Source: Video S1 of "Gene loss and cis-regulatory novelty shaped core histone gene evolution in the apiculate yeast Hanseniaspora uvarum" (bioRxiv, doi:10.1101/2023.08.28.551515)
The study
The authors compare how core histone genes are regulated across budding yeasts, swap histone genes and promoters between H. uvarum and Saccharomyces cerevisiae, and use live imaging of genetically modified H. uvarum to follow its cell cycle and histone levels. H. uvarum belongs to a genus of bipolar budding yeasts whose genomes lack many cell-cycle and DNA-repair genes.

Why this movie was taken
It records growth without exposure to fluorescence excitation light, for comparison with cells that are exposed. The strain carries H2A fused to mNeonGreen at the native HTA1 locus, but only phase contrast was recorded, so no fluorescent marker is visible. Cells from a mid-log culture were fixed in place on a concanavalin A-coated slide in SC medium at 30 °C. Single panel, one image every 2.5 min, from 00:00:00 to 02:40:00 on the printed clock (HH:MM:SS). Scale bar 5 µm.

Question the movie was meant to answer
How long does a cell cycle take in these cells without excitation light, and when do mother and daughter cells each form their next bud after division?

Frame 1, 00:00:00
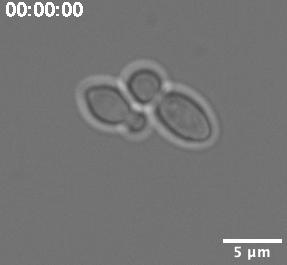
These are *Hanseniaspora uvarum* cells, lemon-shaped yeasts that divide by bipolar budding: each bud emerges at one end of the long axis, and successive buds typically use opposite poles. Polarized secretion and wall synthesis drive bud growth while the mother enlarges little; a nucleus then passes into the bud, and cytokinesis and septation close the neck. In *S. cerevisiae* budding roughly accompanies S phase, but this genus has lost many cell-cycle genes, including the G1/S repressor *WHI5* [PMC6528967], so that timing cannot be assumed. In the companion recording that images H2A-mNeonGreen, nuclear histone stays flat for about 30–40 minutes after budding, then doubles just before the nucleus divides. Here it is not imaged, so budding and separation serve as the clock, and neither S phase nor mitosis can be seen.

The cells are already at different cycle stages, as expected of an unsynchronized mid-log culture. One mother, about 4 µm long, carries a small bud of about 1.5 µm joined through an open neck at its pole, so it is early in its budded phase, probably before histone accumulation. The larger oval cell, about 5.5 µm long, abuts a rounder cell of nearly 3 µm at its own pole. A faint bridge between them suggests a large bud still attached, later in the cycle, although a just-divided daughter would look similar.

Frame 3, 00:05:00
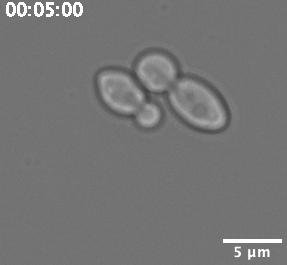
Both mother-bud pairs stay at about the stage they started in, and neither pair separates nor starts a new bud in these 5 minutes. The cells look larger than before, but a focus shift has reversed the contrast at their edges. The small bud keeps nearly the same size relative to its neighbours, so any growth is too small to measure. Its mother is probably still building bud wall, with histone accumulation yet to come if this strain's usual timing holds; phase contrast cannot show it.

The rounder cell still meets the pole of the large oval cell through a narrow grey junction, and the two hold their alignment. This favours a large bud still attached, although a finished septum can also hold daughter to mother, so cytokinesis remains undated. Two faint round bodies inside the large mother are more likely vacuoles than nuclei, because in the histone-imaged companion recording dark round bodies mostly lack H2A; they cannot be taken as evidence of mitosis.

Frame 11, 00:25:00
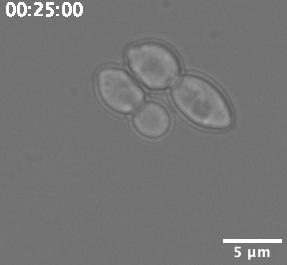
The small bud is growing steadily by adding membrane and wall, widening from about 2 to 3 µm while its mother hardly changes, as expected when secretion is directed into the bud. Its neck remains in place, and this pair has not reached visible separation.

The other pair appears to have moved through late division. The rounder cell enlarged and elongated while joined to the large mother, supporting the reading of an attached bud, and from 00:20:00 a pale band crosses their junction, probably a septum. In the mother, a dark round body shifted to the far end around 00:12:30 and by 00:22:30 lay nearer the middle. It is probably a vacuole: in the histone-imaged companion recording the nucleus waits beside the budding neck before it divides, and dark bodies mostly lack H2A.

By 00:25:00 both cells have pointed ends opposite their shared junction, the daughter's already discernible at 00:22:30. Growth has probably been redirected to these poles before budding, almost together in mother and daughter, though tip maturation into the lemon shape would look similar; neither has a distinct new bud yet.

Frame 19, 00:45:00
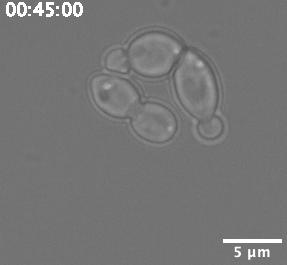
The divided mother and daughter have both started their next cycle, confirming that their pointed ends were growth sites. By 00:30:00 each bears a tiny bud at the pole opposite their junction, and both buds reach about 2 µm by 00:45:00. The smaller daughter therefore shows no obvious delay, unlike typical *S. cerevisiae* daughters, which spend longer in G1. About 10 minutes separate the first septum-like band from budding, so the unbudded phase is brief. That does not date S phase, since this strain accumulates histone only some 30 minutes after budding.

Between 00:27:30 and 00:30:00 these two cells swing abruptly about their junction, which becomes a dark line with a point-like hinge. This indicates that cytokinesis is complete; enzymes probably cut part of the septum and turgor snapped the cells into a bend.

The other pair's bud lengthens to nearly 4 µm, still attached. A dark body moves from mid-mother to near the far pole by 00:45:00, as in the first mother before septation. It travels away from the neck, where the nucleus should be waiting, so it is probably a vacuole and says little about anaphase.

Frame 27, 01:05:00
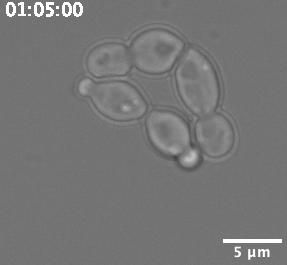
The second pair has now completed division and started another cycle, repeating the order seen in the first. At 00:47:30 a band crosses the neck, probably a septum. By 00:50:00 the daughter has pivoted about a narrow contact, indicating that cytokinesis is done and the septum partly cut; by 00:52:30 its strong contrast means it has tilted out of focus.

Both cells sharpen at the poles opposite their junction, then bud there: the daughter by 00:55:00, the mother by about 00:57:30 to 01:02:30. Again the smaller daughter does not lag, and septum to bud takes roughly 10 minutes, so the unbudded phase is short in both. This mother already had a small bud at 00:00:00, so its bud-to-bud cycle is probably about an hour or slightly more.

The first pair's buds reach about 3.7 µm long, still attached. The broader of those two cells, which was the daughter at that division, and its bud each contain a dark body by 01:02:30; these are more likely vacuoles than separated nuclei.

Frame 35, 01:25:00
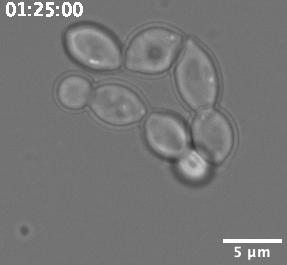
The first division's two descendants are completing another round together. Between the broader cell and its bud, a sharp band, probably the septum, crosses the neck by 01:22:30. By 01:25:00 the new daughter has swung outward and tilted out of focus, touching only at a narrow point, so cytokinesis is complete. The previous snap came at 00:27:30–00:30:00, making the division-to-division time about 52–57 minutes, near the earlier one-hour estimate.

The longer cell was slightly ahead in septation but has not yet snapped: a pale band crossed its neck from about 01:17:30 and persists as a curved line, so the wall can stand for several minutes before it is cut. That bud's free end has sharpened, as has the longer cell's opposite pole, where it meets its former partner. Growth is probably being redirected there, as expected for bipolar budding, but no new buds are visible.

The second pair's buds keep swelling while their parents barely grow; the one in focus doubles from about 1.4 to 2.8 µm. The dark body in the broader cell wanders and persists, so it remains a poor guide to mitosis.

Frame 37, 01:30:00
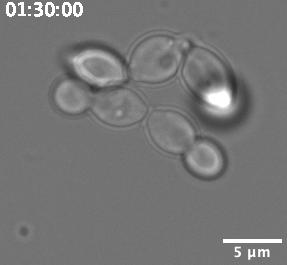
The longer cell has now finished dividing, and its sister, the broader cell, is probably already budding again. The longer cell's daughter tilts out of focus by 01:27:30 and stands almost end-on by 01:30:00. This sharp pivot about the neck indicates that cytokinesis is complete and the septum partly cut. With the last snap at 00:27:30–00:30:00, its division-to-division time is about 55–60 minutes, close to its sister's.

At the pole where the two sisters once divided from each other, a small projection appears by 01:27:30 and is a distinct round bud, under 1 µm, by 01:30:00. Its outline runs into the broader cell, the likelier parent, though the longer cell cannot be excluded. If so, this cell has switched poles, as bipolar budding predicts, within about 10 minutes of its septum. Both new daughters show narrowed free tips, possibly early buds, but defocus leaves this open.

The second pair's buds, now about 3 µm, remain attached.

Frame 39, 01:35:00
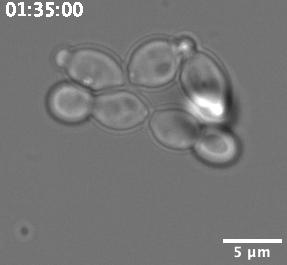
The broader cell's new daughter has now started its own cycle, and its bud emerges at the tip opposite its birth junction. The narrowed tip noted earlier was therefore a growth site: a small round body is visible there by 01:32:30 and is a clear bud of about 1 µm by 01:35:00, as the daughter settles back into focus. This is again about 10 minutes after the septum-like band. If the bud between the two older sisters belongs to the broader cell, mother and daughter budded within roughly 5 minutes of each other, so a long daughter-specific unbudded phase again looks unlikely. That bud has grown to over 1 µm, probably through polarized secretion. It brightens as it rises out of focus, still linked to the broader cell's tip.

The longer cell's daughter remains steeply tilted, hiding any bud. The second pair's buds keep enlarging, now about 3–3.5 µm. The one nearest the tilted daughter swings gradually along with its parent, but no septum is discernible, so crowding or movement at the neck is possible and division is not established.

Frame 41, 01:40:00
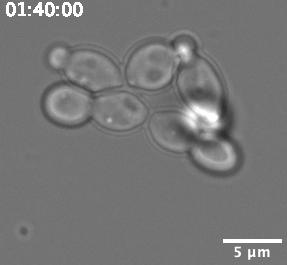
The broader cell's new daughter is pouring growth into its bud, which widens from about 1 to 1.5 µm in 5 minutes while the parent hardly changes, as expected when secretion is focused on the new pole. Both older sisters may now be budding where their poles meet. A bright out-of-focus body of about 1 µm stays next to the broader cell's tip, and behind it a rounder, dark-rimmed outline of roughly 2 µm runs into the longer cell's shoulder. One tilted bud could give the same picture, so this is not settled.

The longer cell's tilted daughter may now be budding too. A small body appears beyond its free end by 01:37:30 and is more distinct by 01:40:00, about 10 minutes after its separation and so matching its relatives' timing. Strong defocus leaves open that this is only the cell's own tip. The neighbouring bud of the second pair is displaced outward, perhaps pushed by this growth.

The second pair's buds, now nearly 4 µm long, remain attached without a visible septum. In one of their parents, a dark body sharpens near the pole away from the bud; this resembles earlier pre-septum cells, but it is probably a vacuole.

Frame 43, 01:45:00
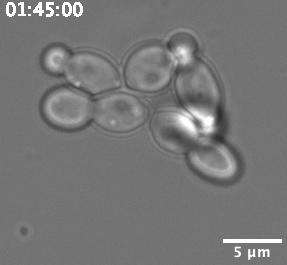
The youngest buds are still taking most of the growth, while the second pair's large buds are near the time their relatives divided but have not separated. The bud on the broader cell's daughter widens to about 2 µm while its parent barely changes. At the older sisters' shared pole, the dark-rimmed bud reaches about 2.5 µm and the bright body beside the broader cell's tip also spreads. Both enlarge in place, fitting one bud from each sister, with secretion still directed into the buds, although overlap keeps their necks from view.

The second pair last divided about 55 minutes ago, and its buds are now about 4 µm long, with no clear septum or snap. In one parent, the dark body moves from near the pole away from the bud back toward the middle. The first mother's dark body made a similar return around septation. It is probably a vacuole shifting as the cell's growth is rearranged, so it does not date mitosis.

The other large bud moves slightly farther outward with its neck intact, probably through growth and crowding. The longer cell's tilted daughter is too defocused to confirm a bud.

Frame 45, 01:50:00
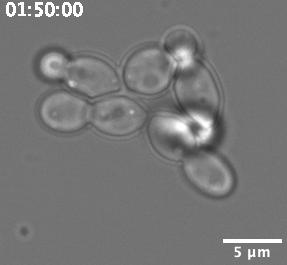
One cell of the second pair is probably laying down its septum. By 01:50:00 a pale band crosses the neck to its large bud, where at 01:45:00 the junction was not partitioned. That pair's last septum-like band was seen at 00:47:30, so one septum-to-septum cycle takes about 62 minutes, close to the first pair's 60. The two cells remain aligned with no snap, so wall cutting has not visibly begun. The parent's opposite pole has sharpened into a point by 01:47:30, suggesting that growth is already being redirected there, before separation; no new bud is visible.

The sister's large bud shifts outward and turns between 01:47:30 and 01:50:00, exposing a small notch beside its neck. This may be the start of separation, but the tilted daughter pressing beside it could have pushed it, and defocus hides any septum.

The younger buds keep enlarging, to nearly 3 µm, while their parents barely change.

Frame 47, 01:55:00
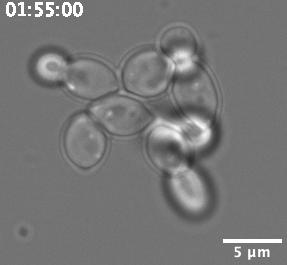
The second pair has now completed another division, with both cells releasing their daughters almost together. The in-focus cell and its daughter are still aligned across the septum at 01:52:30. By 01:55:00 the daughter has swung through nearly a right angle and touches its mother only at a narrow corner of the old neck. Cytokinesis is therefore complete, and turgor probably rounded out the two end walls once part of the septum was cut. Counting from the snap at 00:47:30–00:50:00, division to division takes about 62–67 minutes.

The sister's large bud swings and tilts out of focus in the same 2.5 minutes, so it has probably separated too; the notch at its neck was likely an early sign, although crowding may have contributed.

The in-focus mother and daughter are both pointed at the poles opposite their junction, consistent with growth already redirected there, but neither has a distinct bud. The younger buds, about 3 µm, remain attached.

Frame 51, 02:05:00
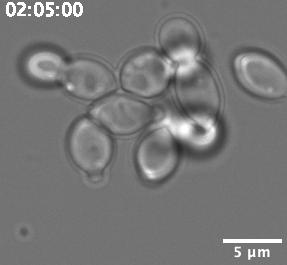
The second pair's in-focus mother and daughter have entered their next cycle, with growth breaking out at the poles they had already sharpened. The daughter has a tiny projection by 02:00:00, which becomes a clear bud of about 1 µm by 02:05:00. The mother's small bud is discernible at her opposite pole by 02:02:30. Septum to bud again takes about 10–12 minutes, and the daughter shows no delay, so the unbudded phase is short in both.

The sister's division is now confirmed. Her daughter is still touching her at 01:57:30, but by 02:00:00 a free lemon-shaped cell of matching size lies beside the cluster, and it then turns and drifts away. The remaining septal wall has evidently parted; tilted off the slide, the daughter probably had little concanavalin A contact to hold her. Any bud on the parent's inner pole is obscured by the crowded, defocused cells there.

The first lineage's younger buds reach about 3–3.5 µm and remain attached. The rounded one at the older sisters' shared pole now lies in focus above a notch that joins the longer cell's shoulder, making that cell its likelier parent. The bright body between it and the broader cell is then probably the broader cell's own bud, rising out of focus.

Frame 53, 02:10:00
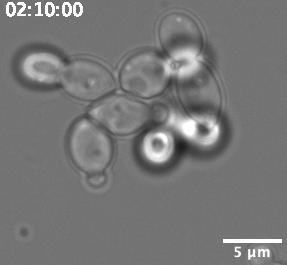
The second pair's in-focus mother and daughter are now in matched early bud growth. The daughter's bud widens from about 1.3 to 1.6 µm and shows a defined neck, and the mother's becomes a clear round body of about 1.5 µm. Their parents barely change, as expected if secretion is polarized into the buds. Histone accumulation is probably still ahead in both, since in this strain it starts some 30 minutes after budding; it is not visible here.

Their sister, which had lost her own daughter, turns by 02:07:30 and stands nearly end-on by 02:10:00. She has probably lost her grip on the slide, and may have been pushed by the mother's new bud growing against her. Her own next bud, due about now, cannot be seen in this orientation. Her released daughter has left the field.

In the first lineage, the bud on the broader cell's daughter lengthens from about 3.1 to 3.6 µm, and the rounded one at the older sisters' shared pole also elongates. Neither shows a septum; roughly 35–40 minutes after emergence, both are probably accumulating histone and approaching mitosis.

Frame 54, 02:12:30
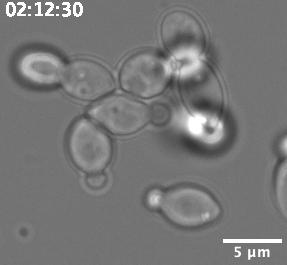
The second pair's sister has probably lost her last hold on the slide, and she now seems to reveal the bud that was hidden while she stood on end. The upright cell is gone from beside the cluster, and a 5 µm lemon-shaped cell lies flat just beyond it, with a bud of about 1.2 µm at one pole. If this is the same cell, she budded within about 20 minutes of dividing, like her relatives, so detachment has not stopped her cycle. She was unobserved between frames, however, and her released daughter or an unrelated drifting cell could look the same. Another budded cell enters at the field's edge, also of unknown origin.

The attached mother and daughter keep growing similar buds, now roughly 1.7 µm each, consistent with polarized secretion continuing in both. In the first lineage, the large bud on the broader cell's daughter hardly enlarges and shows no septum; its parent's small internal bodies rearrange, but do not identify mitosis.

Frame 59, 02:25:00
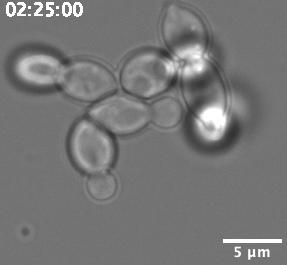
The first lineage is probably nearing another division and already preparing new growth sites. The bud between the two older sisters keeps a rounded free end until 02:20:00, then sharpens by 02:22:30 and is clearly pointed by 02:25:00. Its relatives showed this around septation, and about 60 minutes have passed since that lineage's last division, so polarity is probably shifting to the new pole. Overlapping, defocused cells hide its neck.

The longer cell's tilted daughter turns abruptly between 02:22:30 and 02:25:00, and a blurred body appears on her other side. This may be her bud snapping away, but she could simply have rotated. The bud on the broader cell's daughter barely grows and shows no clear septum.

The second pair's attached mother and daughter keep feeding their buds, both now about 2.6 µm, while the parents hardly change. The free budded cell drifts away by 02:15:00, so its identity stays unconfirmed.

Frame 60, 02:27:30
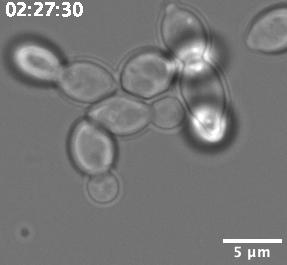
The first lineage is entering its next round, and the cell that grew as a bud between the two older sisters now appears to be budding itself. Its sharpened free pole carries a knob well under 1 µm wide, confirming that the pointed tip was a growth site. In its relatives new buds followed septation, so it has probably divided from its parent, although crowded, defocused cells hide that neck.

The broader cell's daughter has probably divided too. Her large bud swings about the neck by 20–30° and a sharp notch opens beside it. If this is a snap, her birth-to-first-division time is about 60–65 minutes, much like the older cells' cycles.

The blurred body beside the longer cell's daughter is gone, fitting a bud released from her, but rotation remains possible. A lemon-shaped cell enters nearby; its origin is unknown.

The second pair's buds, about 2.7 µm, remain attached and are growing slowly.

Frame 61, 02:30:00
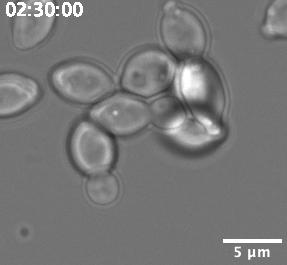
The broader cell's daughter has now shed her bud, confirming that the swing at 02:27:30 was the end of her first division. The large bud is gone and its former neck is a free, tapered pole. She was born by about 01:25:00, so birth to first division took about 62 minutes, with no sign of a longer daughter cycle. Two lemon-shaped cells now drift at the nearby edges; either could be the released daughter, but neither was followed there.

Two buds did grow at the older sisters' shared pole. The bright body there moves about 2 µm in one frame and lies as a body nearly 3 µm long over the longer cell, while the cell with the knob-like bud stays in place with its base exposed. The bright one is probably the broader cell's bud swinging free about 65 minutes after that cell last divided. The knob is still no more than 1 µm.

The longer cell's daughter swings from end-on to lie across that cell's pole, showing two tapered ends but no clear bud; she is probably held only loosely. The second pair's buds stay near 2.7 µm, unseparated.

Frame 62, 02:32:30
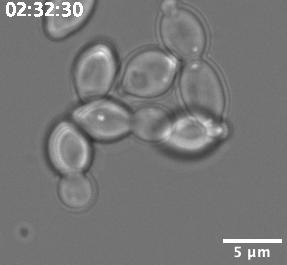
The broader cell has probably released its bud, which settles the parentage at the older sisters' shared pole. The bright body over the longer cell is gone, leaving the broader cell with a free, pointed inner pole. The longer cell now meets the base of the cell born there end to end through a neck, with a bright granule on each side, so it is the parent of that cell. Each older sister thus grew one bud at this pole; the broader cell's division-to-division time is about 65–70 minutes.

The newest generation is already budding. The knob on the longer cell's offspring is rounder, about 1 µm wide, with a clearer neck. A similar bright projection appears where the tilted daughter's outer pole overlaps the longer cell's free pole; it is probably a bud, but could belong to either.

The broader cell's daughter turns steeply away from her, exposing that second tapered pole, so little wall probably still joined them. Neither has a clear new bud.

The second pair slides 1.5–2 µm away with both necks intact, consistent with weak anchorage. Their buds are about 2.9 µm wide, with no septum.

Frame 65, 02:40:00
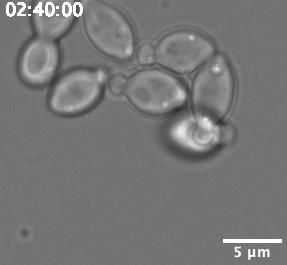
The colony ends with more new cycles under way. Having shed its bud from the inner pole, the broader cell buds at its other end, the pole its previous daughter vacated, by 02:35:00; the bud reaches about 1.3 µm by 02:40:00. This is the pole switch that bipolar budding predicts. The longer cell's offspring swings sharply about its narrow contact with that cell between 02:37:30 and 02:40:00, already carrying a bud first seen at 02:27:30. Budding therefore need not wait for visible wall separation, and snaps can date cytokinesis late: this one comes 70–75 minutes after the longer cell's previous snap, although septation was probably well before.

The projection beside the longer cell's free pole stays there as the tilted daughter rotates, so it is probably the longer cell's own bud, again at the pole opposite its last one.

The second pair drifts with large buds attached and no clear septum. Overall, cycles dated by snaps take roughly 52–70 minutes, with this late snap the exception, and the clearly followed mothers and daughters rebud about 10 minutes after septation.

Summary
*H. uvarum* cells grow by directing wall and membrane into one polar bud while the parent barely enlarges. They then form a septum, partly cut it, and direct growth to the opposite poles. The first pair had a septum-like band from 00:20:00, snapped apart at 00:27:30–00:30:00, and carried tiny buds on both cells by 00:30:00. The second pair followed, with a band at 00:47:30, a snap by 00:50:00 and buds at 00:55:00–01:02:30. Second-round snaps came at 01:22:30–01:27:30 in the first lineage and 01:52:30–01:55:00 in the second, each followed by budding. A first-lineage daughter budded by 01:32:30 and shed her own bud at 02:27:30–02:30:00. At the pole shared by the first two cells, each grew a bud: the broader cell's rose out of focus and left at 02:30:00–02:32:30, and the longer cell's stayed attached until it swung at 02:37:30–02:40:00. Several cells detached or tilted, so some late identities remain uncertain. S phase, mitosis and histone levels were not visible. Rapid rebudding shows a short unbudded phase, not a short G1: in the companion recording of this strain with histone imaged, nuclear H2A doubles only from about 35 minutes after budding, just before nuclear division.

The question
The movie answers this for a few cells. Most took about 52–70 minutes from division to division, centred near one hour; septum to septum was about 60 minutes. A first-lineage daughter needed about 60–65 minutes from birth to her own division. New buds appeared roughly 5–15 minutes after the first septum-like band, in mothers and daughters alike, usually within about 5 minutes of each other. The lost G1/S repressor *WHI5* [PMC6528967] may help explain this, but the movie does not test it. The main evidence is at 00:20:00–00:30:00, 00:47:30–01:02:30, 01:17:30–01:35:00, 01:50:00–02:05:00 and 02:27:30–02:35:00. The limits are few cells from one cluster, 2.5-minute sampling, defocus, and no nuclear signal. The study reports a slightly longer cycle, about 80 minutes, in cells exposed every 5 minutes.

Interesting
1. The next growth site is prepared before cells separate. A parent pole sharpened by 01:47:30, before its 01:55:00 snap, and one cell bearing a bud from 02:27:30 swung free only by 02:40:00. Polarity may be only loosely coupled to wall separation. I am fairly sure of the order, less sure of its cause. Imaging a Cdc42-GTP reporter with a septum dye would test it.

2. A dark body moved toward the pole away from the bud and back around septation, at 00:12:30–00:22:30 and, less completely, at 01:40:00–01:50:00. It is probably a vacuole: in the histone-imaged companion recording dark bodies mostly lack H2A, and the nucleus waits beside the budding neck. Why it moves is a guess, perhaps reversal of the cell's polarity. A vacuole dye with a Cdc42-GTP reporter would test it.

3. Daughters snap within one frame interval, some 2.5–10 minutes after the septum-like band, and remain hinged at a corner (00:30:00, 01:55:00). Uneven septum cutting under turgor could cause this. The hinge is clear; the mechanism is a guess. *Hanseniaspora* lacks *DSE2*, which helps degrade the wall between daughter and mother [PMC6528967], so other enzymes must do the cutting. Faster imaging, osmotic shifts, or deletion of remaining chitinase or glucanase genes would test it.

